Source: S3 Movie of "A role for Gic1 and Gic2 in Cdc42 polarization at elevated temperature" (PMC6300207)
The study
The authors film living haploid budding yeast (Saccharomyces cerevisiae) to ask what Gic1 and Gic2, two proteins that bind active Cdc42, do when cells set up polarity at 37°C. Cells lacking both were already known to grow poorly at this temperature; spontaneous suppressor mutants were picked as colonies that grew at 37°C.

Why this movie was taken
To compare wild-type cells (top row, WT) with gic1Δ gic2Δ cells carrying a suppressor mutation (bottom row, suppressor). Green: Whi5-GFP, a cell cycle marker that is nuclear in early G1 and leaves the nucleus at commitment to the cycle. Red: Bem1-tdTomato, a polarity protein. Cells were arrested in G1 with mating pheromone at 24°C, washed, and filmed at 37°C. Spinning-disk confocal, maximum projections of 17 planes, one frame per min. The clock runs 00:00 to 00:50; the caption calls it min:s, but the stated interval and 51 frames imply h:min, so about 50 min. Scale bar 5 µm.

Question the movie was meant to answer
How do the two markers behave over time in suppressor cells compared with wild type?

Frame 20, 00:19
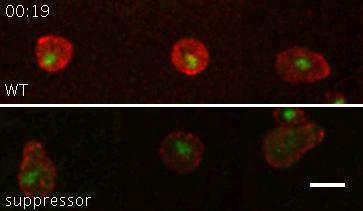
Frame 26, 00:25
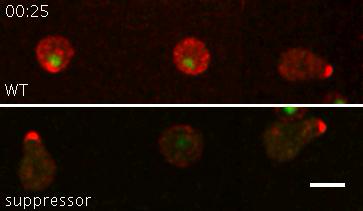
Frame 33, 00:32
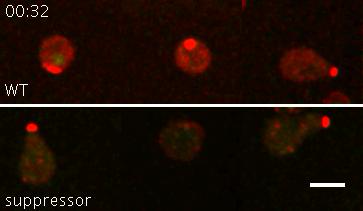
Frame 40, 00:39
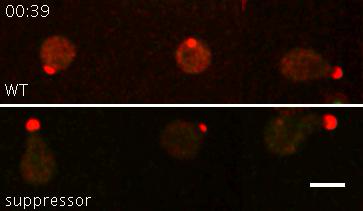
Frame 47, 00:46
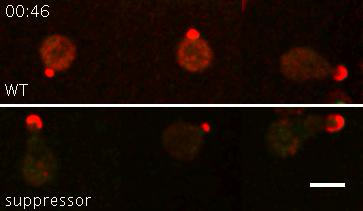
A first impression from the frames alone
Bud stage tracks the later of two events, Whi5 exit or a lasting Bem1 site, not either one alone. The left and middle wild-type cells both hold a Bem1 site by 00:30, but the left keeps nuclear Whi5 until about 00:35, and its bud site is still a small dot at 00:50 while the middle cell has a larger bud. The round suppressor shows the opposite order: Whi5 is out by about 00:28, like the middle wild-type cell, but its Bem1 site is dense only at 00:36, and it too has only a small dot at 00:50. Its dot and the left wild-type dot advance by similar small amounts late in the movie. The three pear-shaped cells complete both events by about 00:24 and have the largest or most open Bem1 crescents. This looks like an AND gate: a Cdc42 site formed before commitment would wait for Cdk1 before driving growth, and a committed cell would wait for a site. The gate is inference, and an old mating tip could also speed the pear-shaped cells.

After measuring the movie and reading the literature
Bud may wait for site and commitment
In 12 yeast cells from two films the bud site began to swell about 5-12 minutes after the later of commitment and a lasting polarity patch; four late-polarizing cells show that a committed cell does not bud without a site, while the reverse, a site waiting for commitment, rests on three to six cells and a test that is biased in its favour.

What could not be tested comes first: no cell had Cdk1 held off after polarizing, and no film shows the outline needed to score Bem1 cells' bud emergence. That a site 'waits' is therefore inference.

A budding cell must commit (Whi5 leaves the nucleus) and build a polarity site (Bem1 clusters). The first reader proposed that bud stage tracks the later event.

The order of events is real. In the left wild-type cell a broad Bem1 crescent appears at frame 29, while Whi5 is half out at 31 and at baseline by 37, when the crescent tightens. In the round suppressor Whi5 is half out at 26, yet the site forms at 36-37. Both have small dots at frame 51.

The comparison of bud size is weaker. In 5 of 6 cells site and half-exit lie within 2 min. The middle wild-type cell's bud points out of plane, and by outward shift the left cell is slightly ahead.

One half of the rule holds: 4 of 4 measured late polarizers, one here and three in S1, reach outgrowth 5-8 min after the patch but 13-18 min after commitment, and two S2 cells agree by eye. The paper reports this (Fig 2D).

The other half, an early site waiting for commitment, has mixed support. Across 12 cells the later event predicts outgrowth best (SD 2.2 min, against 2.9 for patch and 3.6 for Whi5), no single cell accounts for this, and patch-first cells take longer (11.2 against 7.3 min; permutation p 0.008). But lead and delay share the patch time, which favours such a result; the leads are 1-4 min in 5 of 12 cells, within measurement doubt, since the paper's curve has almost no cells polarized that early. Without the left cell and an S1 cell with a leftover mating crescent, patch alone does as well at two of three thresholds. The left cell stays the slowest when timed from half-exit (12 min); timing from 85% exit rescues it but leaves the right suppressor pear at 2 min.

The idea is in print in most parts. Optogenetics shows metastable Cdc42 before Cdk1 and stable, budding sites after it; a review describes the two steps and cites the same group's 2019 study, which I could not open.

Verdict: order of events confirmed, bud-size comparison only partly, rule partly supported, mechanism untested. Timing the 94 wild-type cells of Fig 5B with an independent bud marker would settle the timing; analog-sensitive cdc28 would be needed for cause.

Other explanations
1. A gate where a pre-commitment site waits for Cdk1: about 30% that these cells show it. For: the 12-cell tests above; WT left and the S1 mating-crescent cell have the longest patch-to-outgrowth times (both 14 min). Against: from the paper's own Start mark WT left still takes 12 min, the longest of 12; it falls to 7 only with 85% exit, chosen after seeing the data, and by that mark the right suppressor pear takes only 2 min. Shared-variable bias. Leads are only 1-4 min in 5 of 12 cells.
2. Slow Whi5 export in WT left reflects a slow CDK rise that delays everything: about 35% for that cell, compatible with either account. For: Whi5 falls from 0.7 to baseline over frames 29-37, against 27-32 in WT middle. Not separable from 1.
3. Geometry and mating shape confound bud size across cells: about 80% that it contributes. For: WT middle's out-of-plane site; pears bud at the old tip and are also early. Against: it cannot explain the late site in the round suppressor.
4. Display artefact: about 5% as full explanation; saturation alters areas, not the order of events in the round suppressor.

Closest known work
Nearest opened: PMC5536948 (Witte 2017; passages). Before Cdk1 activation Cdc24 recruitment gives a metastable Cdc42 pool; Bem1 joins only after Whi5 export, about 13 min before budding; on Cdk1 activation recruitment makes a stable site that induces budding. Same: a pre-Start site, and Cdk1 needed for a productive one. Differs: optogenetic; there Bem1 arrives after Whi5 export.
PMC7328677 (2020 review; passages): two-step Cdc42 polarization before and after Start; CDK1 required for bud emergence; reports that Moran et al. 2019 argue Bem1 and Cdc24 are active before Start.
Moran et al. 2019 (J Cell Biol, same group): NOT opened; the id tried was not in the collection and searches did not return it. From memory, a lead only: daughters polarize before Start and CDK acts downstream of polarization.
PMC13434654 (2026; passages): polarity mutants export Whi5 without a stable pole and bud late or not at all.
PMC6300207 (source; passages): Fig 2D.
Left as new: only a single-cell 'later of two' timing comparison in released wild-type cells.

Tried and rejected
First trackers used boxes that caught the panel separator or scale bar, or clipped the round suppressor bud; redone. First S1 wild-type boxes missed the cells; redone. Patch-to-centre distance failed late in pear cells because the body mask jumps 1-3 um. Threshold 0.35 took speckle for a patch, but its results are reported. My first version called the 'later' advantage wholly due to two cells; leave-one-out and permutation tests did not support so strong a dismissal, so I changed the interpretation from 'cannot tell' to 'partly supported' and raised the gate from 20% to 30%.

